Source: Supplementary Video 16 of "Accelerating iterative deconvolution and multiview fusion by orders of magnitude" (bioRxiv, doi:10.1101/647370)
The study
The authors develop software to register and deconvolve (computationally deblur) 3D microscope images, including a neural network, and test it on cells, embryos and cleared tissue.

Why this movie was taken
It tests the processing on live cells imaged by reflective lattice light-sheet microscopy, where a mirrored coverslip gives a second view but adds out-of-focus background. Human U2OS cells stably expressing mEmerald-α-actinin (grayscale; α-actinin is an actin-crosslinking protein) were imaged within 1 h of plating, with no drug or other treatment described. Left: raw input; middle: Wiener-Butterworth deconvolution; right: output of a network trained with the deconvolved data as its target. Top row: XY (lateral); bottom row: XZ (axial). In the matching figure these are a maximum projection and a single slice; for the movie this is not stated. 100 volumes, 2.5 s apart, clock in min:s (00:00 to 04:07). Bleaching was corrected. Scale bar 5 µm.

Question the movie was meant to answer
How is α-actinin distributed in these cells, does it change over time, and how do the three versions of the images compare?

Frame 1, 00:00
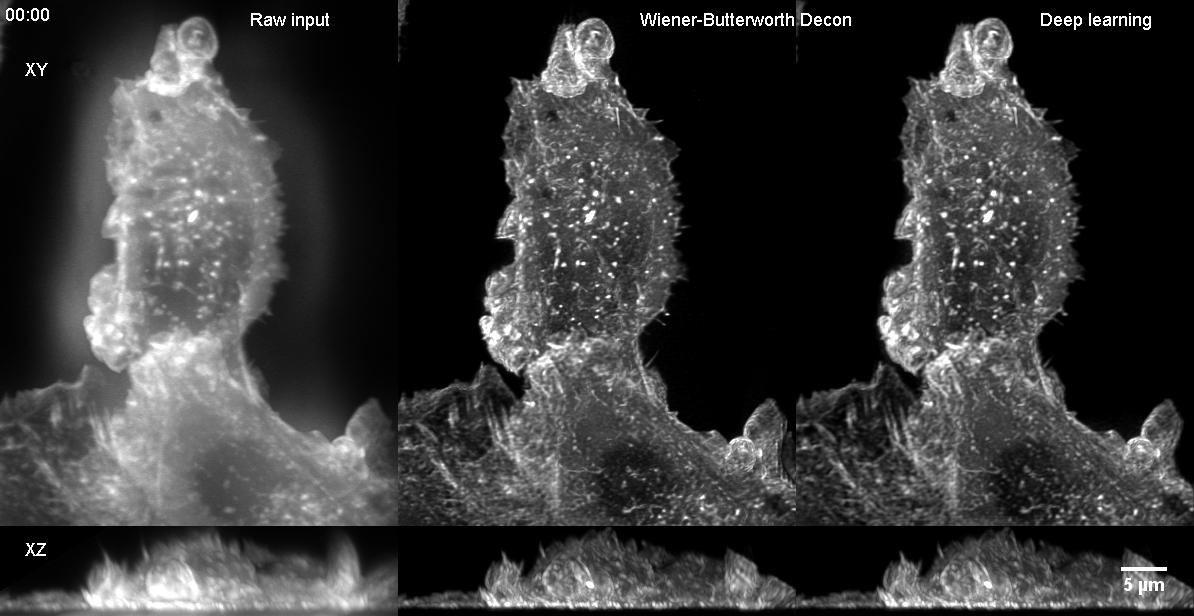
These U2OS cells, derived from a human osteosarcoma, are still settling onto glass within an hour of plating, a stage when adherent cells usually rebuild their actin cytoskeleton from a rounded cortex toward protrusions, adhesions and contractile bundles. α-Actinin is an antiparallel dimer that ties actin filaments together, so mEmerald-α-actinin reports where filaments are crosslinked: in the cortex, in ruffles and along stress fibres. No drug is described, so the recording follows whatever remodelling the cells do themselves over four minutes.

The cells now look only partly spread. An elongated cell body abuts or overlaps a broader one, though a single cell with a waist is not excluded. The elongated body carries many compact α-actinin foci, perhaps actin nodes or young adhesions, while the flat sheet beside the broader body holds oblique bundles resembling early stress fibres. Spikes fringe the margins, and rounded, rim-bright lobes at the tip and flanks are probably blebs or folded ruffles. The dim oval in the broader body is probably its nucleus. In XZ, the cell rises several micrometres above a thin basal layer, with upright projections.

Raw haze hides much of this fine architecture; deconvolution and the network, trained to match it, reveal nearly the same foci and filaments.

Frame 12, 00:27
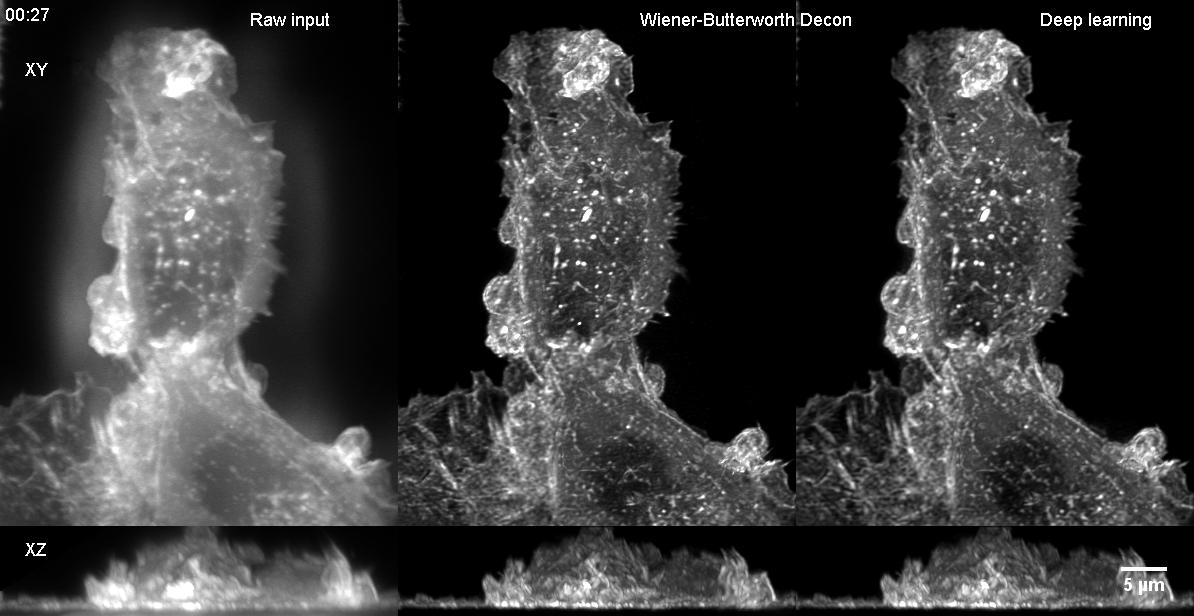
The cells are blebbing, which supports blebs over folded ruffles for most of the rounded lobes in the first note. In other cells, myosin-driven pressure pushes membrane off a weakened cortex. Actin and its crosslinkers then rebuild under the bare membrane, and the contracting new cortex pulls it back (PMC3989058).

Different lobes show different phases here. At the tip, the paired lobes overlap within about 10 s and have crumpled into one α-actinin-rich, wrinkled mass by 00:20. Meanwhile a dimmer lobe swells beside it and broadens the end of the cell from about 12 to 16 µm. On the broader body's free flank, a tall lobe shrinks steadily into a compact, bright remnant, as expected if crosslinked cortex gathers during retraction. The thin veil beside it folds down into spikes, so this flank also carries a ruffle. The lobe cluster on the elongated body near the waist condenses, then puts out a smooth, rim-bright lobe, and a small one bulges at the waist.

Most foci in the elongated body hold their pattern, so α-actinin there is probably in more stable structures. Both processed views show the same changes.

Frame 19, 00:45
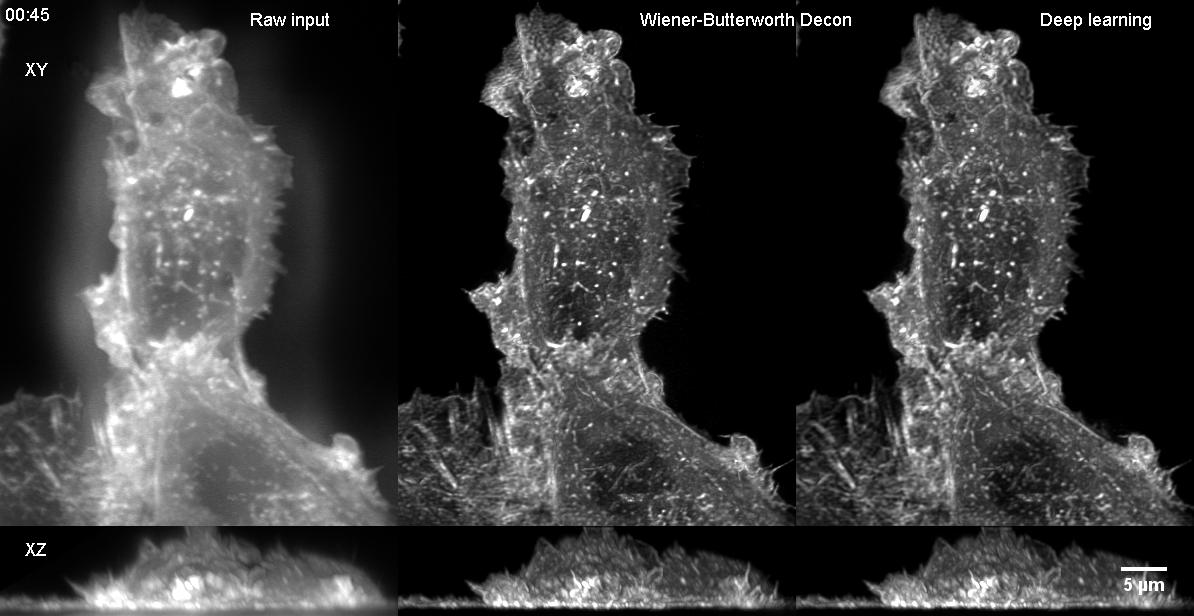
The protrusions now take two paths: the α-actinin-rich blebs condense, while the dim lobe beside the tip keeps spreading and becomes a sheet. The end of the cell reaches nearly 17 µm across by about 00:40. The lobe gains fine α-actinin striations, a long rib and angular corners instead of retracting. That suggests actin polymerising into a network with bundled spikes, so the lobe was probably an advancing sheet or turned from a bleb into one.

Elsewhere contraction dominates. The smooth lobe on the elongated body near the waist loses its round outline within about 8 s, becoming an angular, foci-studded patch with a pointed corner that persists. That corner is probably held by a local adhesion or an actin spike while the rest contracts. The bright tip mass breaks up into small rounded lobes, and a smooth protrusion grows from the opposite shoulder. On the broader body's free flank, the shrunken remnant is now spiky and bears one small lobe. In XZ, the tall projections on this flank are lower.

The largest foci in the elongated body barely move, which supports their being more stable than the bleb cortex.

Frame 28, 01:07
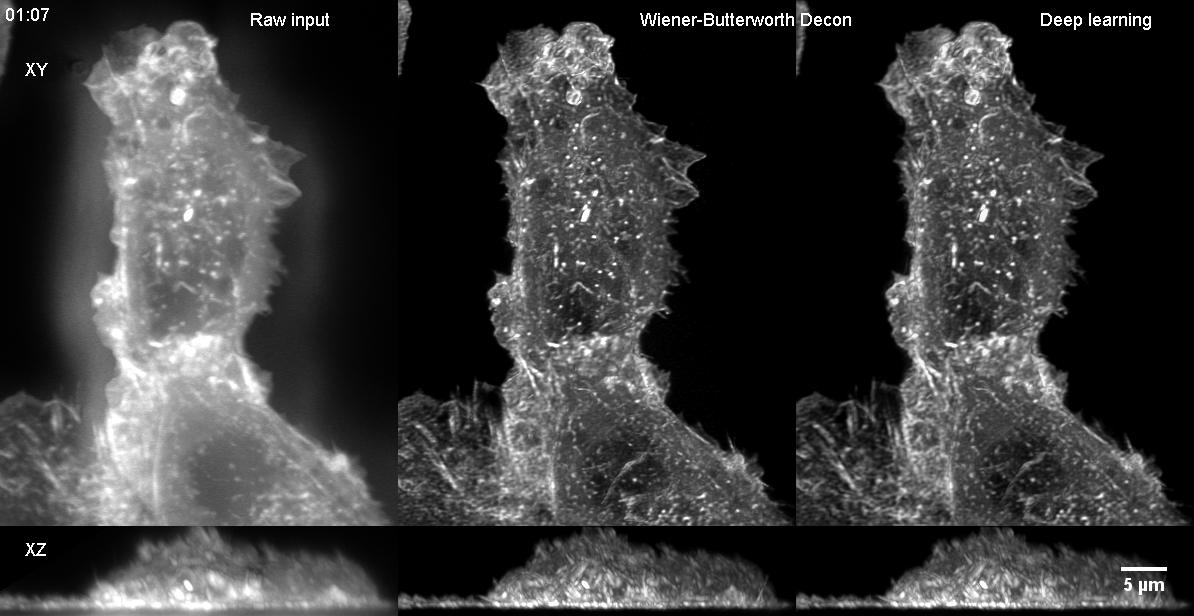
The cells are now resolving some blebs while building spike-ribbed sheets, so two kinds of protrusion operate side by side. On the broader body's flank, the rounded lobe shrinks within 10–15 s into a compact, α-actinin-rich remnant bearing fine spikes, as expected when contractile cortex gathers in a bleb. On the elongated body's free-flank side near the tip, the margin instead pushes out into an angular sheet, mostly after 00:55, with α-actinin along its edge and ribs. That shape suggests polymerising actin and bundled spikes stretching the membrane. By 01:07 its edge already bows inward between two ribs.

At the tip, small lobes merge into a rim-bright bulge as the neighbouring sheet's apex peaks near 00:55. Both then wrinkle, although the sheet still covers most of its area. A small α-actinin ring, left behind as the tip mass broke up, sits just below. The pointed corner near the waist rounds off by 01:00, so any anchor holding it was brief. A bundle at the waist's concave edge brightens, perhaps because tension is aligning filaments there.

Over the presumed nucleus, a filament lengthens from roughly 3 to 7 µm. Both processed views show it but the raw projection does not, so its reality is unproven. The large foci hold.

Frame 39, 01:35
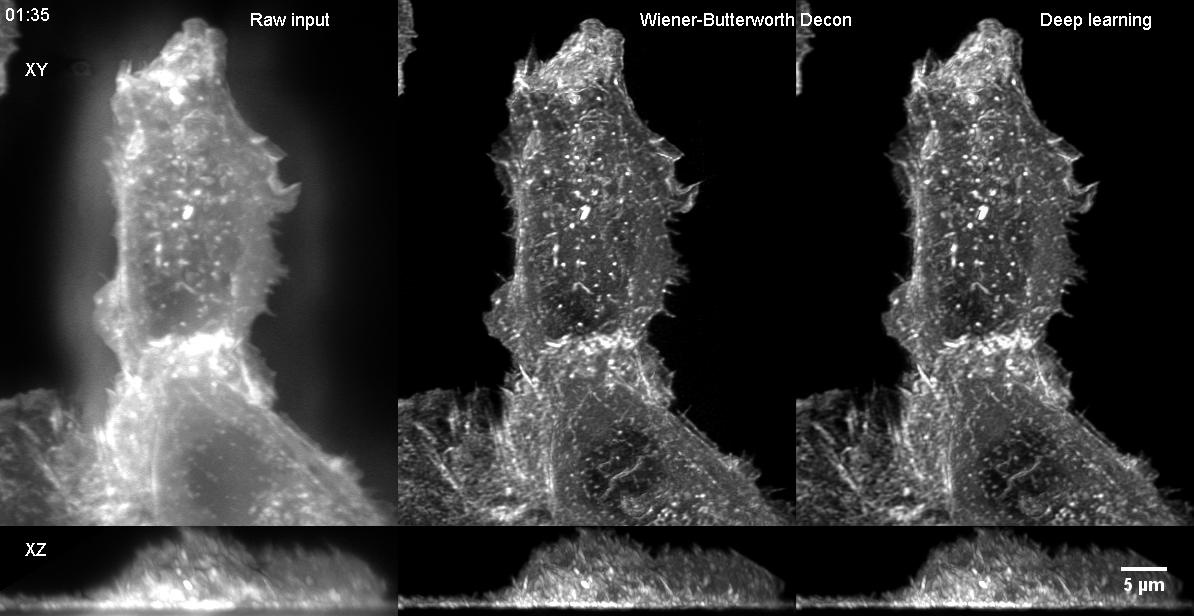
The spike-ribbed sheet on the elongated body's free-flank side has switched from growth to withdrawal. Its corner stretches to a sharp point by 01:12–01:17, while the already bowed margin between its two ribs arches deeply inward. A taut edge does this when stiff spikes or adhesions hold its ends while actin assembly no longer offsets membrane tension and inward pull. The ribs then shorten, leaving a hooked, folded remnant by 01:25. The sheet beside the tip also shrinks, down to a narrow spike, while the tip itself swells and then tapers. The lobe near the waist instead flattens into an angular flap, so protrusions are not synchronised between sites. A separate margin, probably a neighbouring cell's, pushes into view beside the tip, peaks near 01:20–01:30 and begins to withdraw.

At the waist, α-actinin resolves from a diffuse patch into a brighter transverse row of short segments. This could be a maturing cell–cell contact or a contractile band; α-actinin alone cannot distinguish them.

The largest foci persist. The small ring below the tip, left when the tip mass broke up, fades, so it was a short-lived remnant rather than one of the stable foci.

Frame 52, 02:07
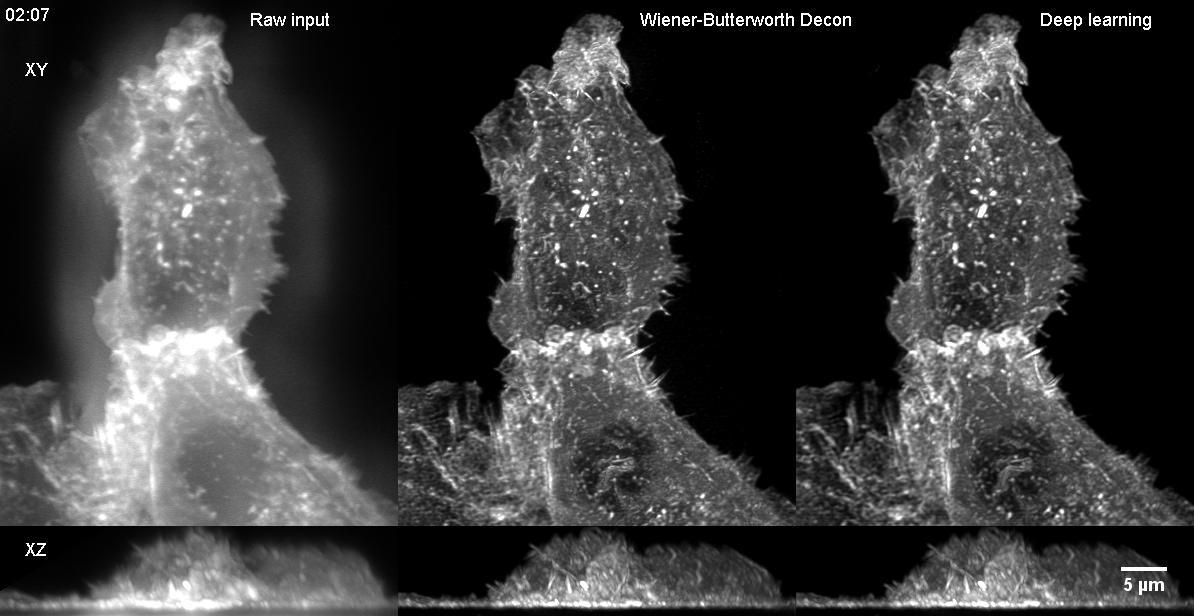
The elongated body has moved its sheet-building to the other side. The hooked remnant on the free-flank side is absorbed by about 01:50, leaving a smoother margin with short spikes. The flat-sheet side near the tip meanwhile pushes out a thin, angular sheet, fastest from 01:37 to 01:47 and still growing at 02:07, with α-actinin along its rim and in ribs below. Local actin polymerisation probably drives it; competition between the two sides for actin is possible, but one alternation cannot show it. Part of the broader body's free flank also re-extends, by at least 2 µm before 01:57, while the neighbour's margin has left the field.

The tip repeats its bleb cycle, swelling into a smooth bulge by 01:50, crumpling by 02:02, then putting out new lobes. The flap near the waist rounds off again.

At the waist, small rim-bright lobes appear along the α-actinin row from about 01:57, and parallel spikes emerge at its concave edge. The row is thus partly a protrusive margin, which weakens a simple contractile band and fits one cell's edge overlapping another. Over the presumed nucleus, the wavy filament seen only in the processed views compacts into a folded cluster, perhaps a buckling bundle or surface fold. The largest foci persist.

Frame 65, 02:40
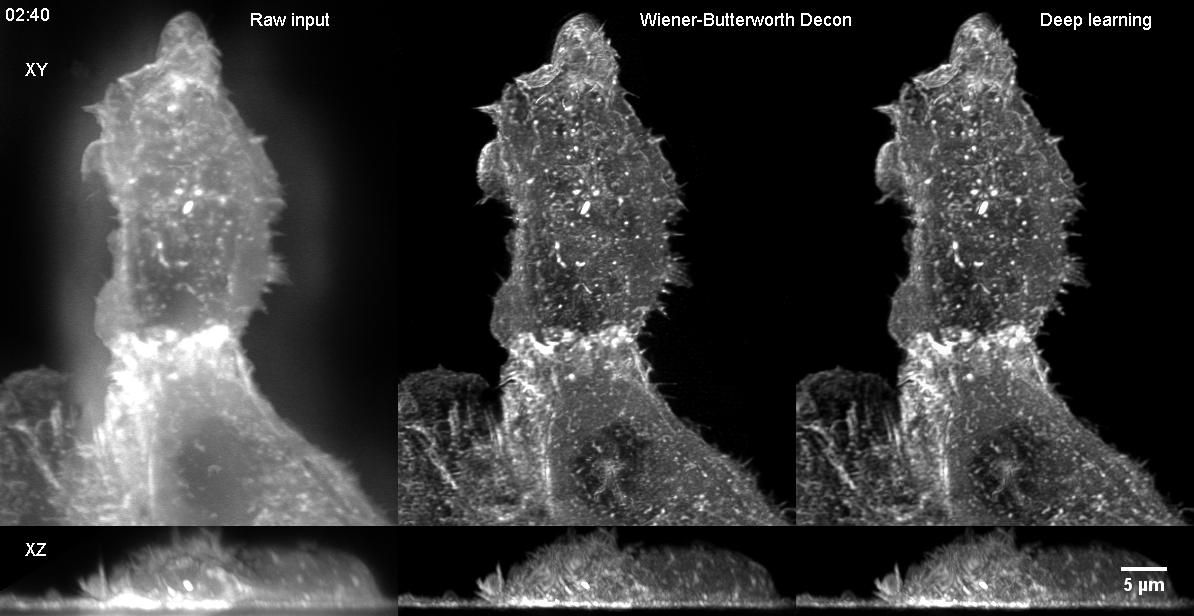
The elongated body is reshaping the sheet on its flat-sheet side rather than simply withdrawing it. The sheet keeps growing until about 02:15. Its upper corner then pulls back by 2–3 µm, leaving a sharp spike, while the margin nearer the waist still advances by about 2 µm. Total sheet area therefore stays nearly constant until about 02:35. By 02:25 the advancing part gathers into a puckered lobe, which becomes rounded and rim-bright by 02:35. An upright projection appears at the matching side in XZ, so the lobe may be a sheet curling off the glass into a ruffle; a bleb remains possible.

The tip swells into a smooth dome by 02:25, then narrows as its surface wrinkles with α-actinin, another probable bleb cycle. At the waist, rim-bright lobes flatten into irregular patches and the long parallel spikes disappear, so those protrusions are transient. The neighbouring flat sheet advances by about 1 µm with a rounder front, its bundles persisting.

Over the presumed nucleus, the folded cluster opens into a star-like array roughly 5–7 µm across. A small crescent at its core also appears in the raw view, though the arms do not. Actin stars about 5 µm wide are known in adhering HeLa cells (PMC5316839). The largest foci remain.

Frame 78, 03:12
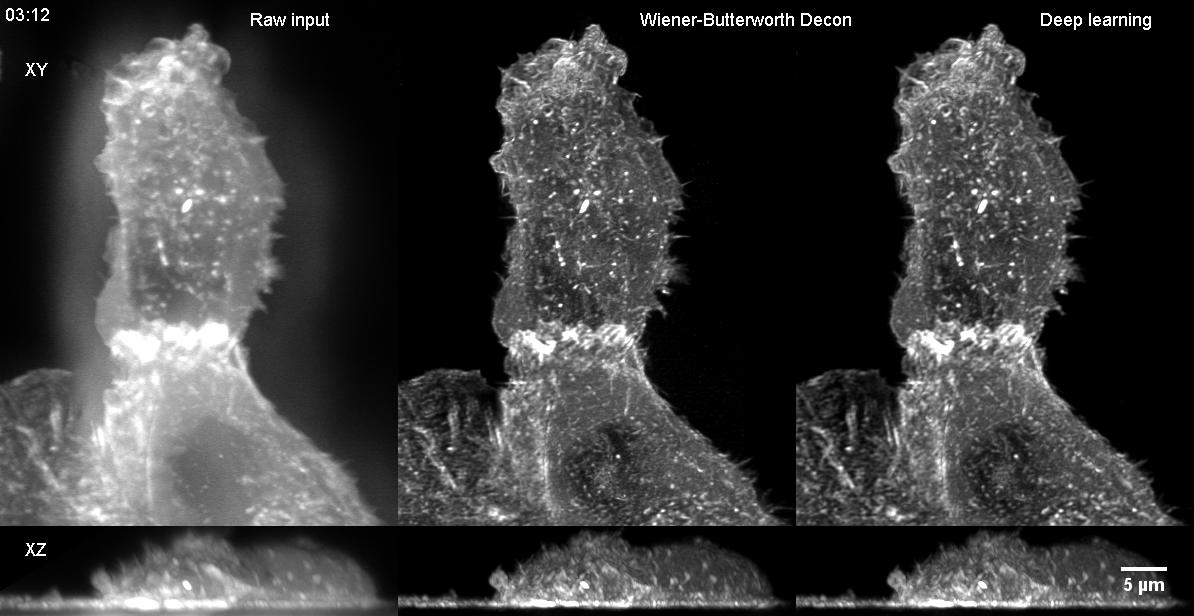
The elongated body is now concentrating α-actinin at the waist while its tip and flank sheet collapse. Patches below the waist thin out as the row narrows and brightens; from about 03:02 its free-edge side resolves into short, parallel oblique segments. In XZ, a bright stretch of matching width lies in the layer against the glass, so the row is probably basal rather than a fold on the upper surface. Filaments are probably being gathered near adhesions, at a cell–cell contact or a contractile band. Whether α-actinin moved in from the dimming patches or was recruited from the cytosol cannot be told.

The tip's dome crumples within 5 s, a dim lobe then swells sideways until about 02:55, and by 03:12 it has broken into several small rim-bright lobes on a blunter end. The flank sheet loses nearly half its area. Its lobe sharpens to a point by 02:55, then rounds up smaller and puckers. In XZ its spike disappears early, but the lobe stays lifted off the glass, first as curled loops and then as a knob. That sequence favours a withdrawing, curling ruffle over a simple bleb.

Over the presumed nucleus, the star-like array disperses, so it was transient. The largest foci still hold.

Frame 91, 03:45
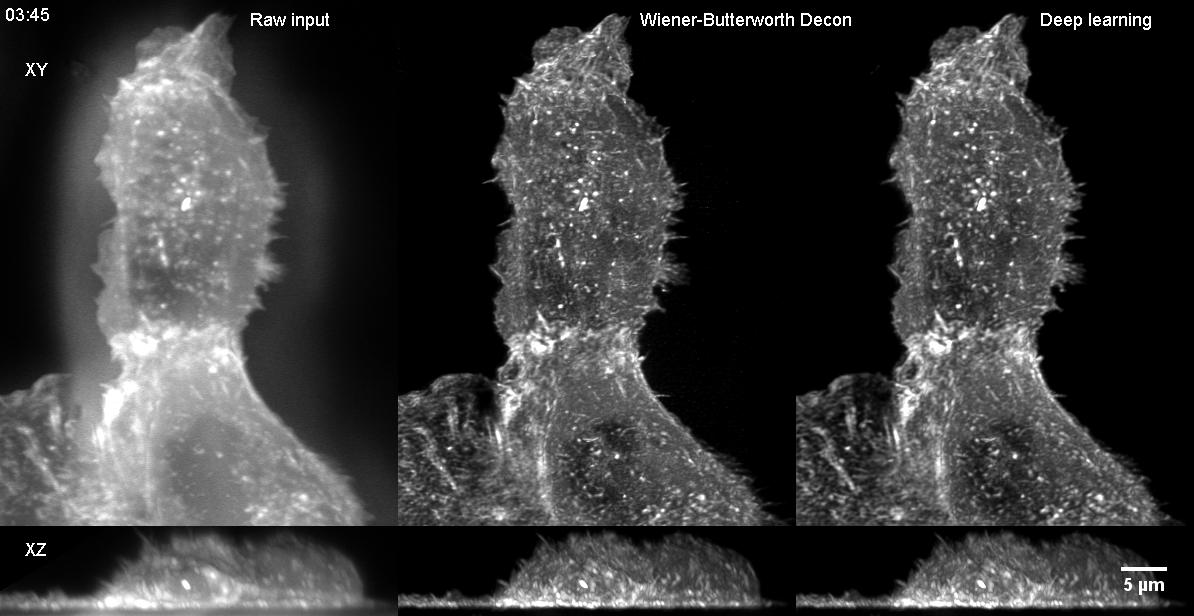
The elongated body is dismantling the α-actinin row at the waist that it had just strengthened. From about 03:22 the half near the concave edge thins into scattered short segments, while the other half curls into a compact mass that then shrinks. The bright stretch against the glass in XZ fades with it, so a basal structure is coming apart. The waist stays about 15–16 µm wide, which weakens the contractile-band reading, and such rapid loss argues against a lasting contact. A transient actin-rich margin or set of adhesions pressed to the glass now fits better. Meanwhile α-actinin builds up where the broader body meets the flat sheet, suggesting that actin assembly or folding has shifted there, though transfer of the same molecules cannot be shown.

The tip switches from blebs to a sheet: its small lobes merge into a tapered cap by 03:30, then an angular, rib-supported protrusion extends, probably by actin polymerisation, with a broader lobe beside it by 03:45. The flank lobe near the tip sinks back against the cell in XZ and leaves a spiky margin.

The largest focus persists as smaller foci gather or brighten around it, perhaps a growing actin cluster, while small, transient rings below the tip vanish.

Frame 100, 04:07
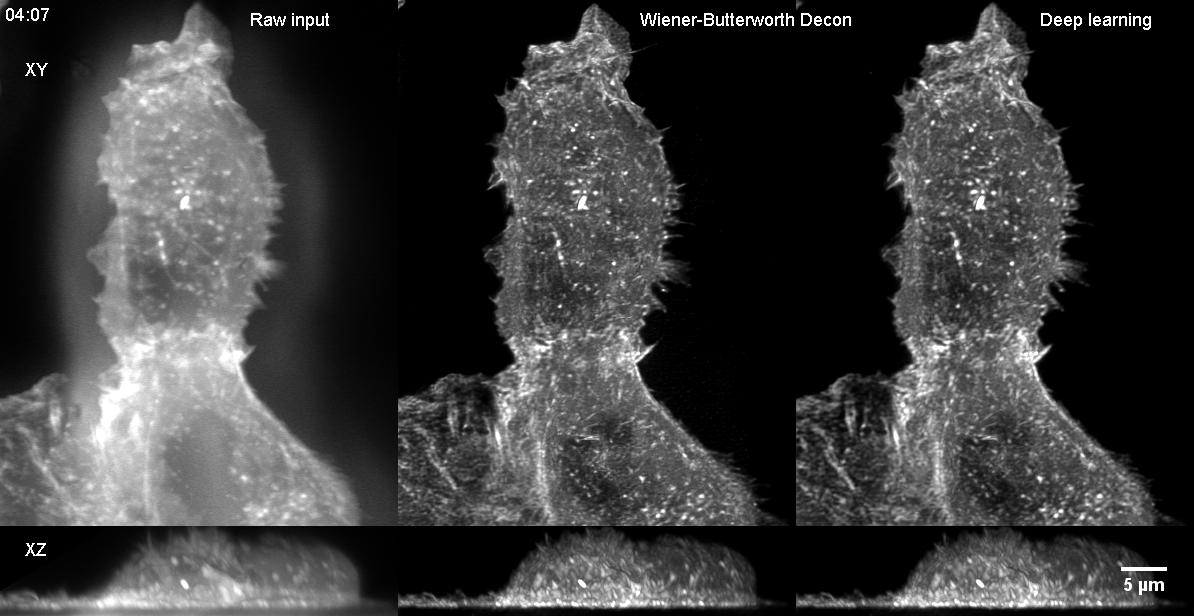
The elongated body ends the recording still remodelling, with its tip collapsing one protrusion and starting another. The rib-supported sheet folds into a narrow, α-actinin-rich flap by 03:52 while the neighbouring lobe swells. Both crumple into a wrinkled cap by 04:00, and a pointed protrusion rises from it by 04:05. That folding fits a sheet losing support and curling back as a ruffle, beside a probable bleb.

At the waist, the compact mass loosens and dims, the row stays fragmented and the bright basal stretch in XZ is nearly gone, further supporting a transient basal structure. The α-actinin build-up beside the flat sheet spreads into several clumps but does not fade overall, so this site remains active as the row disappears. A spike at the concave edge grows into a splayed pair, probably bundled actin, and a small angular flap extends from the opposite flank. The broader body's free flank stands rounder and steeper in XZ.

The largest focus, its satellites and the beaded row below it persist, so interior assemblies outlast the margin's protrusions, which turn over within tens of seconds. Both processed views agree on these changes, although their similarity partly reflects the network's training target.

